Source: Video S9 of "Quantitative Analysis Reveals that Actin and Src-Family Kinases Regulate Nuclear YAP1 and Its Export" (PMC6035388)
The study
The authors use fluorescently tagged YAP1, live imaging, photobleaching and mathematical modelling to study how YAP1 moves between cytoplasm and nucleus in normal (NF1) and cancer-associated (CAF1) mouse mammary fibroblasts.

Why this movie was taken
It is a representative long time-lapse of CAF1 cells with no added perturbation, used for tracking single cells and measuring their shape, movement and YAP1 distribution. CAF1 are immortalised mammary carcinoma fibroblasts from MMTV-PyMT mice. The cells stably express EYFP-YAP1 (wild type; apparently the green channel) and H2B-Turquoise, a nuclear marker (apparently magenta). Single panel. The printed clock runs from 0 to 835 min, about 5 min per frame over 168 frames; the text describes 5-hr movies, so the file is longer than stated. Scale bar 50 µm.

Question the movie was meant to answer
Does the balance of YAP1 between nucleus and cytoplasm vary over time in individual unperturbed cells, and does it have any relation to cell shape or movement?

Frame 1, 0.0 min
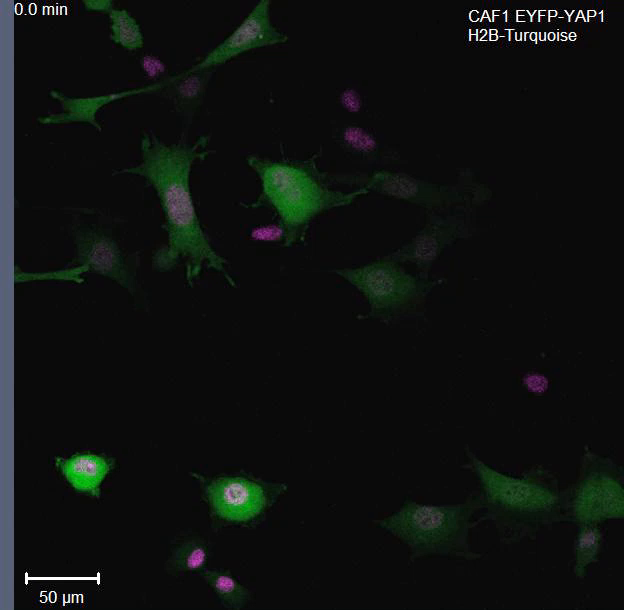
These are mouse mammary carcinoma-associated fibroblasts, contractile, motile cells that pull on their substrate through actin stress fibres and adhesions. YAP1 links that mechanical state to transcription. In the nucleus it binds TEAD factors, while LATS phosphorylation favours 14-3-3 binding and cytoplasmic retention. From other work, YAP1 shuttles continuously, so its distribution reflects the balance of import, export and binding, and can shift without any change in total protein. Here EYFP-YAP1 reports that balance and H2B-Turquoise marks the chromatin. With no perturbation added, the movie asks whether each cell's balance drifts by itself, and whether it follows shape or migration.

At the start the cells are sparse and differ widely in shape. Some are stretched and polarised, one with a long thin process ending in a spread tip; others are compact with short protrusions, perhaps incompletely spread or retracting. YAP1 occupies both compartments in most visible expressers: it fills the cytoplasm and overlaps H2B in the nucleus, with no cell showing complete exclusion. Several nuclei have almost no detectable EYFP-YAP1 around them, so expression varies greatly. The compact cells' strong cytoplasmic signal may partly reflect thickness or expression, so the nuclear-to-cytoplasmic ratio within each cell is the meaningful measure.

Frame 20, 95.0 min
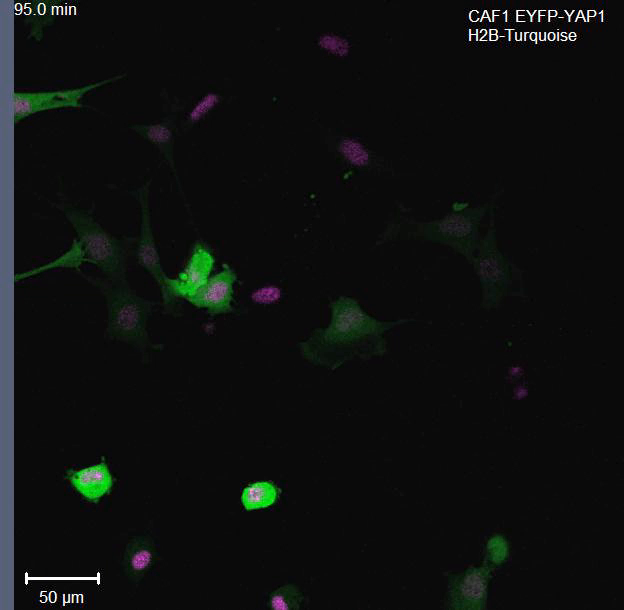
The CAF1 cells are remodelling their shape on a timescale of minutes, and YAP1 stays in both compartments while they do. The long polarised cell moves its body and nucleus along its process toward the spread tip while the rear retracts, which is typical mesenchymal migration. The large stretched cell and its polygonal neighbour bridge the gap between them with processes by 50 min. Between 65 and 80 min the stretched cell collapses into a compact, ruffled body against its neighbour, which has also contracted by 95 min. Such speed suggests adhesion release with actomyosin contraction, possibly triggered by contact, though the timing alone cannot prove it.

EYFP-YAP1 brightens throughout both contracting cells and a compact lower cell that retracts its protrusions, mostly as expected if the same protein fills a smaller footprint. In the lower cell, however, the cytoplasm brightens more than the nucleus: its apparent nuclear-to-cytoplasmic ratio falls from about 1.2 at 30–40 min to 0.7–0.8 by 70–90 min. A shift toward the cytoplasm is possible, but thicker cytoplasm filling more of the optical section would also lower it. An isolated nucleus dims and is replaced by two small chromatin bodies, either division or fragmentation.

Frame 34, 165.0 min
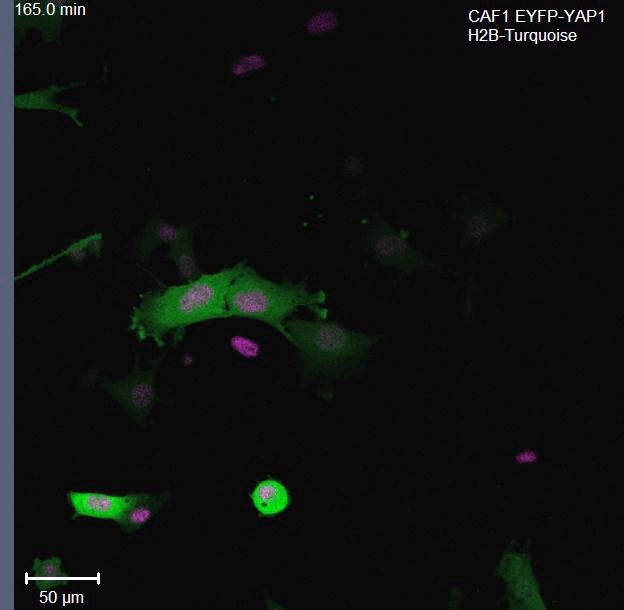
The two contracted CAF1 cells re-spread within about 25 min, so their collapse was a reversible cycle, probably of adhesion release followed by renewed actin-driven protrusion. Their bodies flatten together into a broad sheet with wider nuclei. EYFP-YAP1 dims in both compartments as they spread, which strengthens the thickness explanation. The apparent nuclear-to-cytoplasmic ratio is low, about 0.7 at 115–135 min, and edges up to about 0.8 by 165 min, so any redistribution is slow compared with the shape change. By 155–165 min small gaps open along their contact and ruffles extend from their outer ends, suggesting they are repolarising away from each other.

The two small chromatin bodies brighten, move apart and become compact nuclei, favouring division over fragmentation; one later fades from view.

The compact lower cells diverge: one elongates against a weakly expressing neighbour, while the other stays rounded. The rounded cell's nucleus remains distinct, without visible mitotic condensation, so its shape more likely reflects poor spreading or stress than division.

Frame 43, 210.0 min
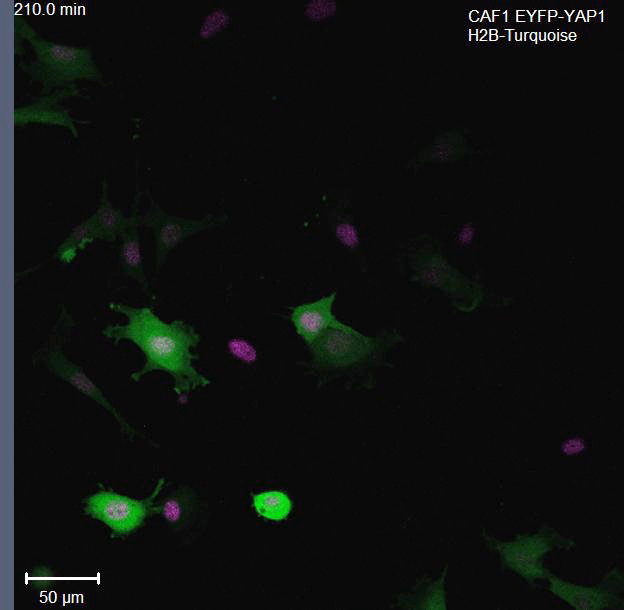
The two neighbouring CAF1 cells complete their separation, supporting the earlier suggestion that they were repolarising apart, and YAP1 shifts toward the nucleus beforehand. From 165 to 205 min the apparent nuclear-to-cytoplasmic ratio climbs from about 0.8 to 1.0–1.1 in both. In the larger cell the nuclear YAP1 signal rises while the surrounding cytoplasm dims, with nuclear area and H2B nearly unchanged. Nuclear compaction cannot explain that; net import or retention is likely, although thinning cytoplasm probably contributes.

Until 200 min the gaps at their contact widen and only a narrow attachment remains. By 210 min it has broken, and the nucleus of the cell next to the weak expresser has jumped about 26 µm within 5 min as the body shrinks against that neighbour. This is too fast for ordinary fibroblast crawling, so actomyosin tension stored across the attachment was probably released as recoil. Contact inhibition of locomotion is a plausible cause of the pulling. Both separated cells become compact with smaller nuclei, and EYFP-YAP1 brightens in each.

A weakly expressing cell stretches into a spindle, aligning its nucleus while YAP1 stays in both compartments. The brightest lower cell changes outline but still fails to spread.

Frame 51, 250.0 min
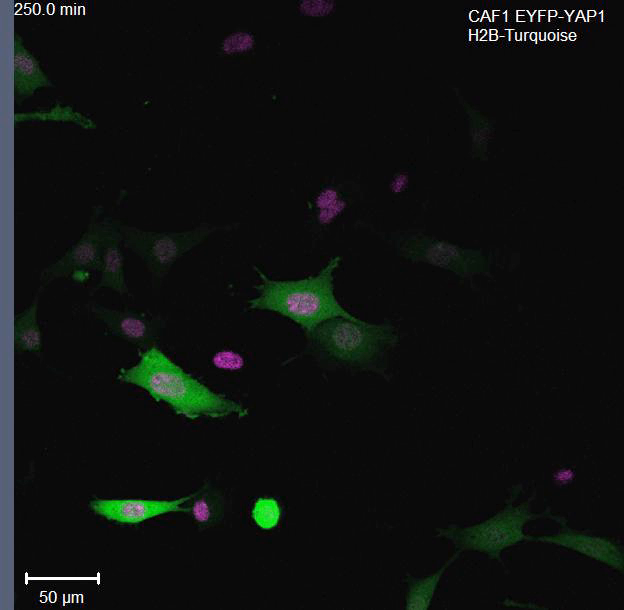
The CAF1 cell that recoiled against its weakly expressing neighbour spreads again within about 15 minutes, the second collapse and recovery in this pair. Its nucleus enlarges while EYFP-YAP1 dims, and protrusions grow mainly away from the contact, which fits continued contact repulsion. The other separated cell becomes an elongated, ruffling migrator. Its apparent nuclear-to-cytoplasmic YAP1 ratio falls from about 1.2 at 210 min to 0.85 at 250 min, as nuclear signal drops and cytoplasmic signal rises with H2B little changed. This reverses its earlier nuclear gain and suggests export or cytoplasmic retention, although its nucleus also widens by about half, so flattening could contribute.

The compact lower cell draws into a spindle as its weak neighbour moves away, probably under tension along their connecting process, and YAP1 stays in both compartments. The cell that failed to spread shrinks and rounds further. Its nucleus fades from view by 245–250 min, weakening the earlier case against mitosis. Without visible condensed chromatin, however, dying or lifting out of focus remain possible.

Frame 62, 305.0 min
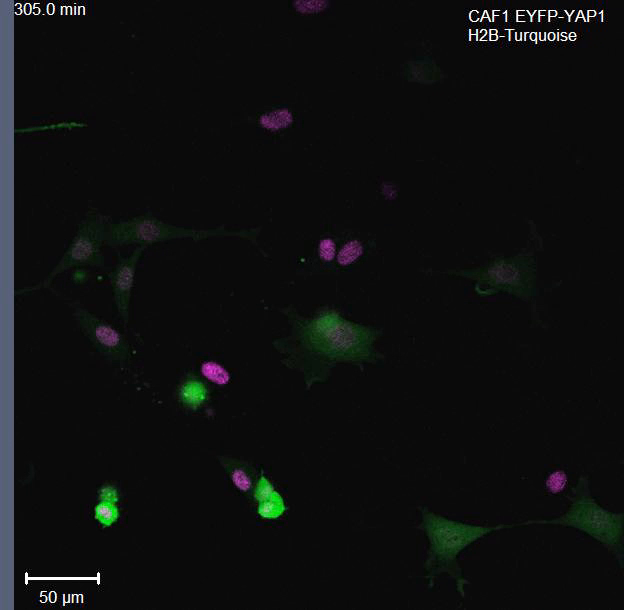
Two bright CAF1 cells divide, temporarily removing the boundary across which YAP1 is partitioned, and two more round up. The spindle-shaped cell is round by 260 min, shows a faint chromatin bar resembling a metaphase plate at 275–280 min and becomes two bodies by 285 min; the already rounded cell splits by 295 min. This corrects the earlier reading of poor spreading or stress for that cell, at least in its final rounding. EYFP-YAP1 fills both rounded cells without a distinct nucleus, as expected after nuclear envelope breakdown; their chromosomes are faint or unseen, probably because they lie largely outside the focal plane. H2B-marked nuclei reappear in daughters by 305 min, with YAP1 overlapping them. One daughter pair begins spreading, while the other stays compact, one member dim and grainy.

The ruffling migrator collapses abruptly between 285 and 290 min, leaving scattered fragments, and by 295–305 min is a smooth sphere without a clear nucleus. That resembles its dividing neighbours, so mitotic rounding is likely, though detachment or death remain possible. The contacting cell rounds by 280 min, then dims and blurs over its spreading neighbour; mitotic rounding or lifting could explain this, so its YAP1 balance cannot be judged.

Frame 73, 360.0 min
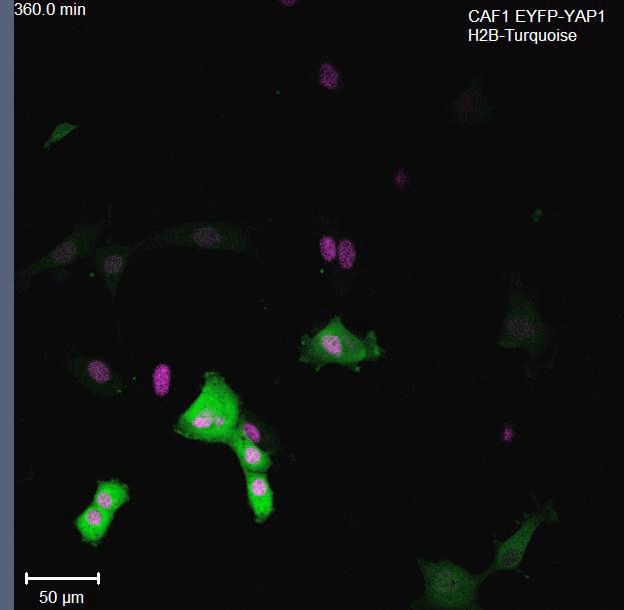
The two pairs of CAF1 daughters settle into interphase, rebuilding the compartments between which YAP1 is partitioned. Their H2B-marked nuclei, small and dense at 315–325 min, become larger and rounder by 340–360 min, fitting chromatin decondensation and nuclear growth. YAP1 occupies both compartments, without clear nuclear enrichment or exclusion. The dim, grainy daughter recovers by 315 min, so it survived.

The collapsed migrator survives too. It blebs vigorously at 315–330 min around compact chromatin that appears as a short rod at 320 min, then spreads into a broad cell from about 340 min while its chromatin resolves into one larger and one smaller body. Condensed chromatin without visible cleavage points to mitosis that ended with failed cytokinesis or poor segregation, though a lobed nucleus is possible; the blebbing probably reflects cortical contractility with weak adhesion. The cell that blurred over its neighbour also re-spreads, showing one prominent nucleus; this favours temporary lifting over completed division.

Elsewhere, two bridged cells lose their connection by 315 min and meet again by 360 min.

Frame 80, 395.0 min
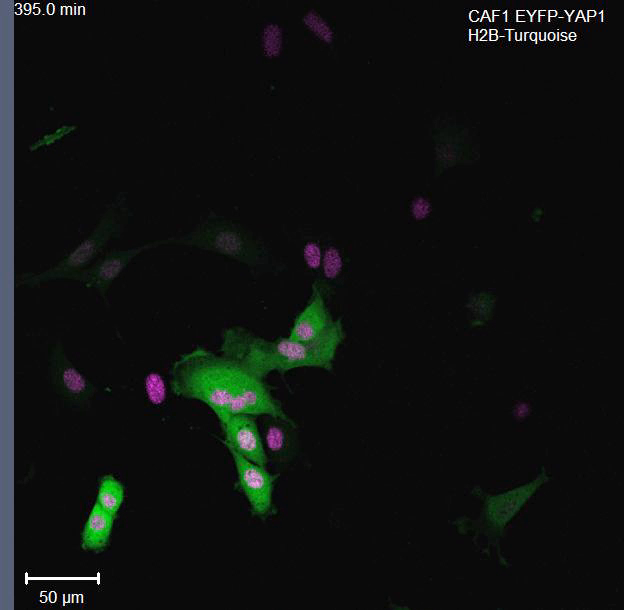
The former migrator spreads into a broad, polarised CAF1 cell, extending a ruffled lamella toward its neighbour and meeting it by about 390 min. Its chromatin opens from two bodies into a cluster of about three lobes by 380 min. This favours abnormal mitotic exit with poor segregation, although a single lobed nucleus remains possible. Its EYFP-YAP1 dims as it flattens and still occupies both compartments, so spreading brings no obvious nuclear shift.

A second YAP1-bright cell with its own nucleus emerges over the neighbour by 390–395 min. The re-spread body at 360 min may therefore have hidden two cells, so its single prominent nucleus was weak evidence against division; either a daughter or the lifted cell reattaching would fit.

Near the field's edge, a bridged cell stretches at 370 min, loses its tether by 385 min and shortens rapidly, probably through elastic and actomyosin recoil, then extends again. One daughter pair spreads somewhat; the other remains compact.

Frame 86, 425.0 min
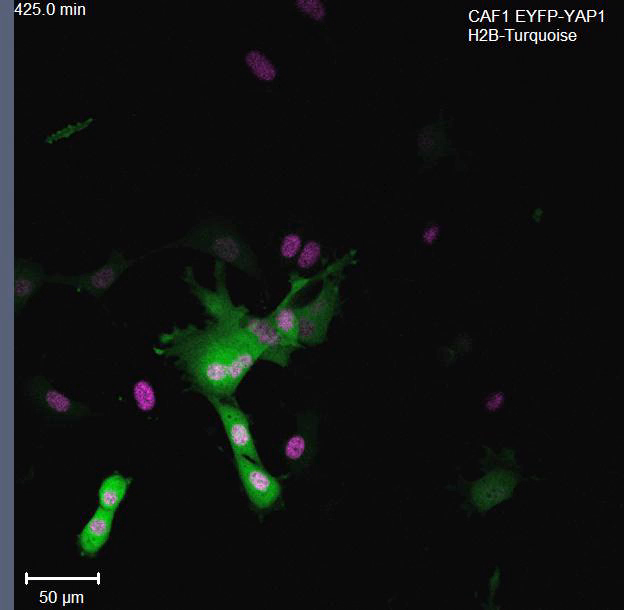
The former migrator repolarises, sending branched, ruffled protrusions toward the weakly expressing bridged cells while its opposite margin holds until 420 min, then retracts abruptly by 425 min. This fits actin-driven advance followed by adhesion release and contraction. Its chromatin lobes open with spreading, then become smaller and closer together, with brighter EYFP-YAP1 overlap. The apparent nuclear-to-cytoplasmic ratio rises slightly, from about 0.8 to 0.9, a change that thickening and the lobed outline could produce without import.

In the adjoining cluster, a third, dimmer nucleus becomes visible beside the overlying cell, perhaps with a fourth by 425 min. Two of these nuclei lie in brighter YAP1 cytoplasm and the dimmer ones in weaker cytoplasm, so the lifted cell and its weaker neighbour may both have divided unseen, though previously hidden cells remain possible.

At the field's edge, a weak expresser loses its trailing process and jumps toward its leading one between 410 and 415 min, probably tail-release recoil. The lower-right cell retracts its long process and loses polarity. Both daughter pairs stay attached, with YAP1 in both compartments.

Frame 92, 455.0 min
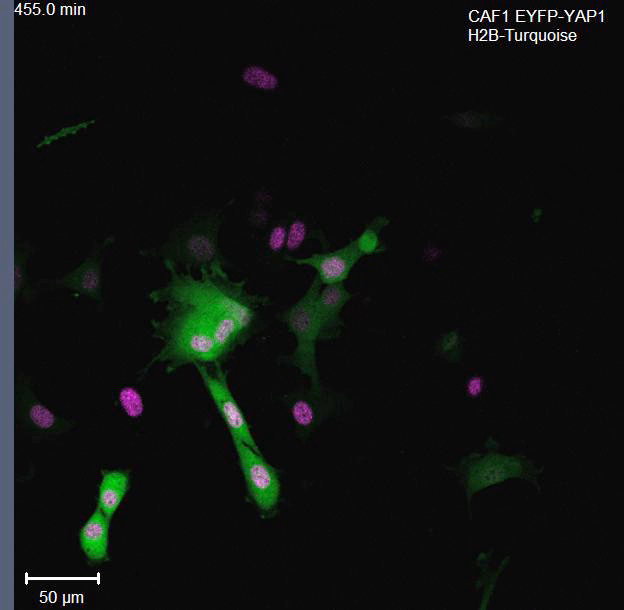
The CAF1 cluster breaks apart as the overlying cell migrates off the former migrator. Its H2B-marked nucleus narrows and dims at 435–440 min, probably deformed or shifted in depth as it is dragged between cells, then follows the leading process and regains a rounder outline. The last tether parts between 445 and 450 min. Another cluster nucleus does not leave: it stays at the migrator's margin and fades beneath or above it by 455 min, so one neighbour probably remains overlapping the migrator. The migrator then withdraws that margin, throws up ruffles on its free side and spreads them into a spiky lamella by 455 min, fitting tension release with contact repulsion.

Its own apparent three chromatin lobes now read as two bodies, one round and one elongated, which makes a binucleate cell after failed cytokinesis more likely. The two dim nuclei beside the departing cell move together, sharing an outline, so a binucleate cell or two overlapping cells are possible.

The daughter pair attached to the migrator stretches and the upper nucleus elongates, yet YAP1 stays in both compartments. The departing cell also shows no lasting nuclear shift beyond what thickness could explain.

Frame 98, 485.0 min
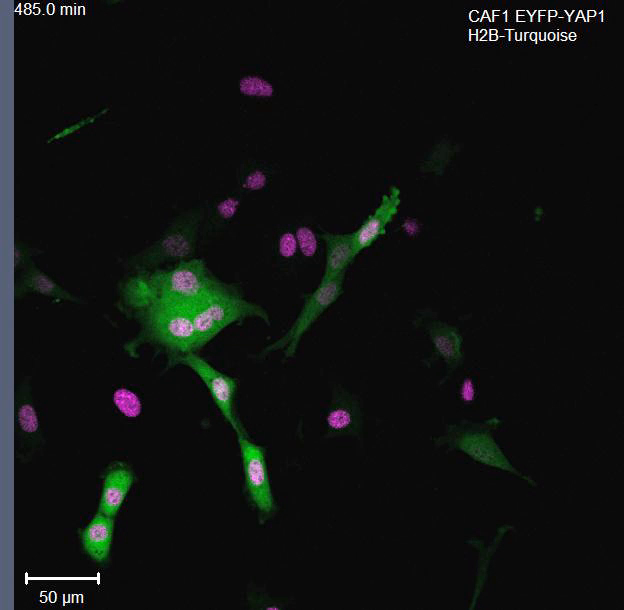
The neighbour left behind on the former migrator changes sides as the spiky lamella withdraws. Its nucleus, only faint at the migrator's margin at 455 min, becomes distinct by 465–470 min and moves to the opposite side from the migrator's round and bilobed bodies. Because this third nucleus came from the adjoining cluster, it probably belongs to an overlapping cell rather than to a multinucleate migrator, although no boundary between them is visible yet and fusion is not excluded. All three nuclei show similar EYFP-YAP1 overlap.

The departing CAF1 cell elongates away from the cluster, its swollen front narrowing into a blebbed tip by 480–485 min, probably from cortical contraction near a weak expresser. The two dim nuclei behind it line up in tandem, favouring two following cells, and their tail retracts. This streaming brings no clear YAP1 shift.

The migrator's attached daughters draw apart to a thin neck, probably under tension. Above the cluster, two small, equal nuclei come into view by 460 min with a tiny chromatin fragment between them and then move apart, probably a recent division that left lagging chromatin.

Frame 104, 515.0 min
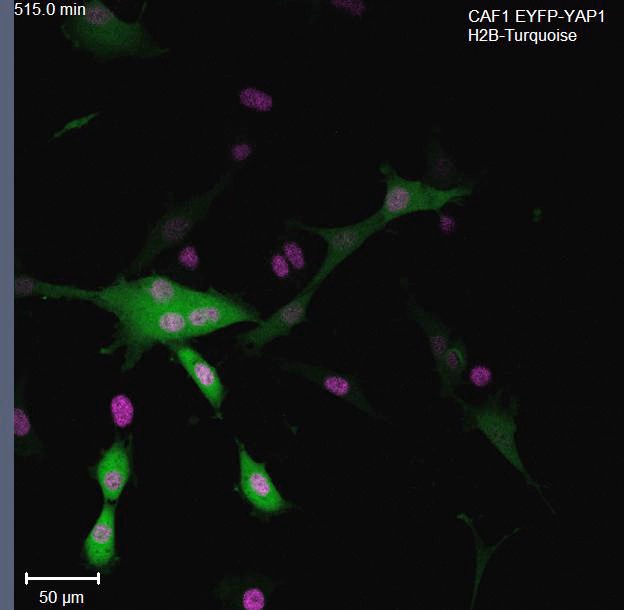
The migrator's two attached CAF1 daughters finally part, about 200 min after dividing. Their neck thins to a thread by 495 min and breaks by 500 min; both cells then shorten, as expected when tension is released, although late abscission or loss of a re-formed adhesion could each explain the break. The other daughter pair now stretches to a similar neck. YAP1 stays in both compartments of all four cells.

The migrator and the cell overlapping it stretch together into a bipolar spindle with their three nuclei still close. The leftover ruffle becomes a process that reaches the edge cell by 500 min; it leaves from the side of the third nucleus, so it may be the overlapping cell's own.

The departing cell replaces its blebs with a broad, forked lamella within 10 min, suggesting that actin protrusion regained control over cortical contraction. Its nucleus rounds and nuclear YAP1 dims, but so does the cytoplasm, fitting flattening. The two dim nuclei separate widely across a narrow waist, supporting two cells, but the rear one moves back toward the migrator, so this is not sustained streaming. The two small nuclei above travel in opposite directions.

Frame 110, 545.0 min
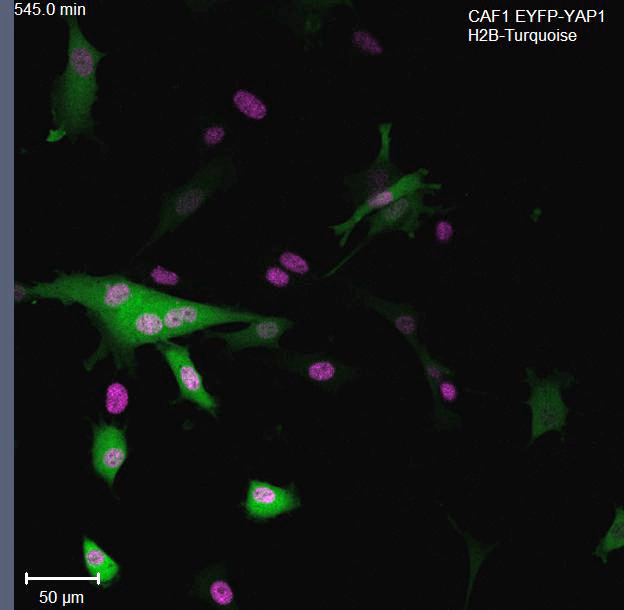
The second CAF1 daughter pair now separates as well: its neck breaks between 525 and 530 min and both cells shorten at once, then begin to spread. Again this looks like tension release, with late abscission still possible.

The departing cell loses its forked lamella by 525 min where it meets the weak expresser, and the follower's tail parts from the rear cell, confirming two separate cells. The follower closes in while the departing cell narrows into a spindle lying across it. Its nucleus thins and brightens in H2B, so compression or thickening could explain any apparent nuclear YAP1 gain.

The weakly expressing right-hand cell reverses: its ruffled front withdraws by 530 min and its body shifts rapidly toward its former tail, probably adhesion release followed by recoil.

The overlapping cells around the migrator creep toward the edge cell while stretching the opposite process; the third nucleus leads and the migrator's round and bilobed bodies follow, as expected if two cells are pulling apart. YAP1 remains in both compartments throughout, so these polarity changes bring no clear shift.

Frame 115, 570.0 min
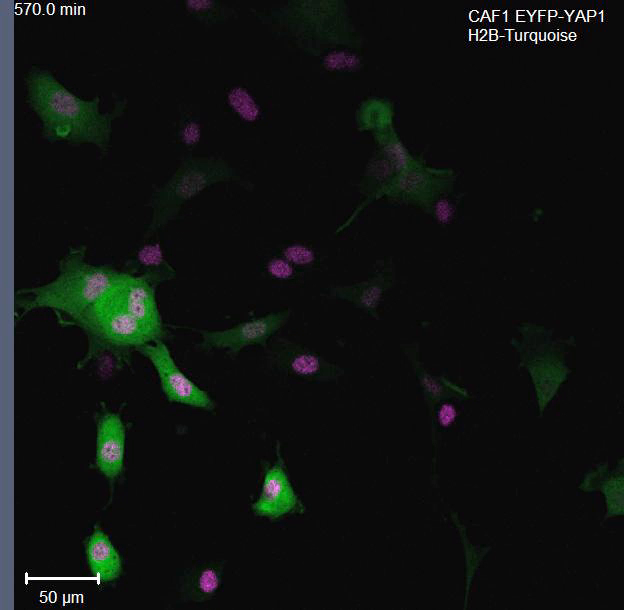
The migrator loses its long process and draws inward, revealing its border with the cell overlapping it. The process holds until about 555 min, narrows by 560–565 min and is only a thread by 570 min, fitting adhesion release and contraction. The round and bilobed nuclei rearrange within a brighter, rounded body, while the third lies in a dimmer, flatter part across a curved margin, as expected for two cells, although a thick body beside its own thin lamella could look similar. YAP1 stays in both compartments.

Below it, a cell with almost no detectable EYFP-YAP1 probably enters mitosis: its H2B becomes coarsely clumped at 560–565 min, then dims by 570 min. Rounding out of focus is likely, but death is not excluded.

The spindle over the weak expresser draws its forked lower process out to a bare spike by 560–570 min while the follower's thin tail disappears, and the process on the opposite side swells into a ring-shaped ruffle. Its nucleus dims with its cytoplasm, so spreading explains the apparent nuclear YAP1 loss. The right-hand weak expresser repolarises, with a broad lamella and tapered tail.

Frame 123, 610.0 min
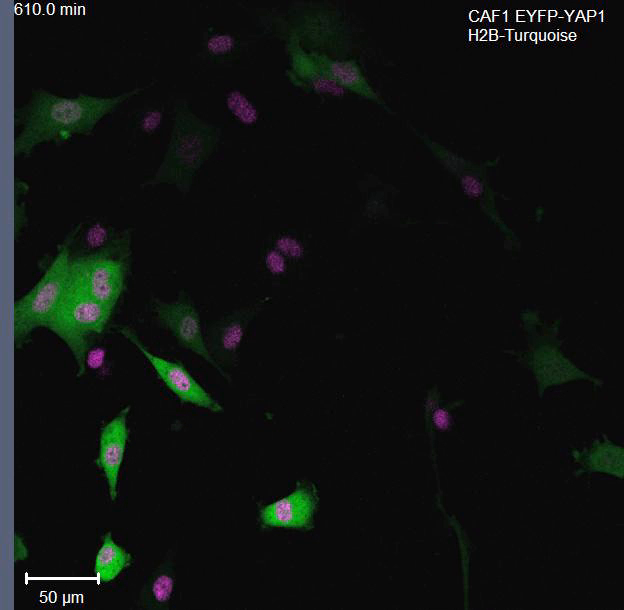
The departing CAF1 cell resumes directed migration. Its ring-shaped ruffle opens by 585 min and its body moves toward a broad, dim cell. The connection to the weak expressers behind stretches from a narrow bridge into a thin thread by 605–610 min, so front traction is probably pulling out a rear that has not detached. YAP1 shows no clear nuclear shift.

The curved margin in the cluster persists as both sides flatten, leaving the third nucleus in a separate cell on the far side. Thickness within one cell would have evened out, so this supports two overlapping cells, with the round and bilobed nuclei in the bright one.

The weak expresser suspected of mitosis regains a small, dense H2B body at 590 min, which is bright by 605–610 min with a dim neighbour. Division with daughters at different depths fits, but pyknosis remains possible.

Nearby, a tethered spindle releases its process by 585 min and rapidly reorients. A compact daughter loses its tail by 605 min and broadens sideways, with YAP1 in both compartments.

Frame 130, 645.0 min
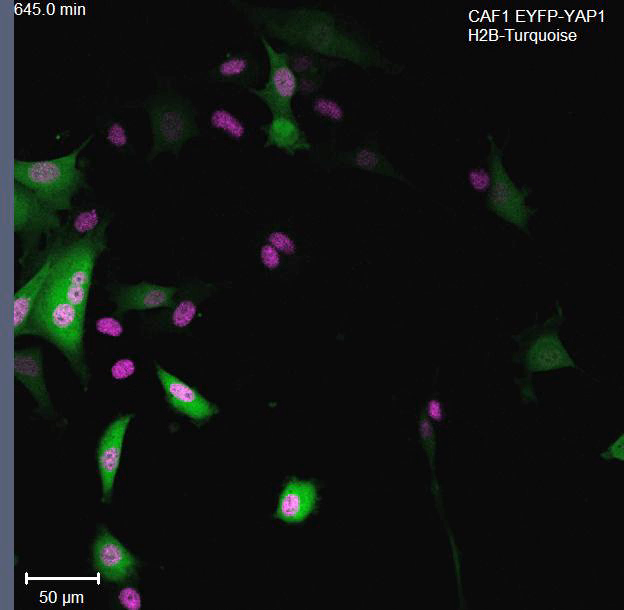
The weakly expressing CAF1 cell suspected of mitosis has divided: two H2B-marked nuclei lie side by side at 615 min, then separate and enlarge as chromatin decondenses, ruling out the pyknosis alternative.

The departing cell's rear thread is gone by 615 min. Instead of advancing, the cell contracts by 620 min, then turns back from the broad dim cell, extending a new process that swells into a rounded front by 645 min. Recoil may have reset its polarity, with contact repulsion contributing. Behind it, a YAP1-bearing body with a faint nucleus separates from the H2B-bright nucleus by 630 min, so the apparent single weak expresser probably comprised two overlapping cells.

In the cluster, the bright cell elongates and its bilobed nucleus stretches into two beads, suggesting mechanical deformation or two touching nuclei. A daughter spindle withdraws its process at 640 min; its nucleus looks brighter in both markers by 645 min, but H2B brightens by about 30% across the whole field then, so a focus change is the likelier cause. YAP1 elsewhere remains in both compartments.

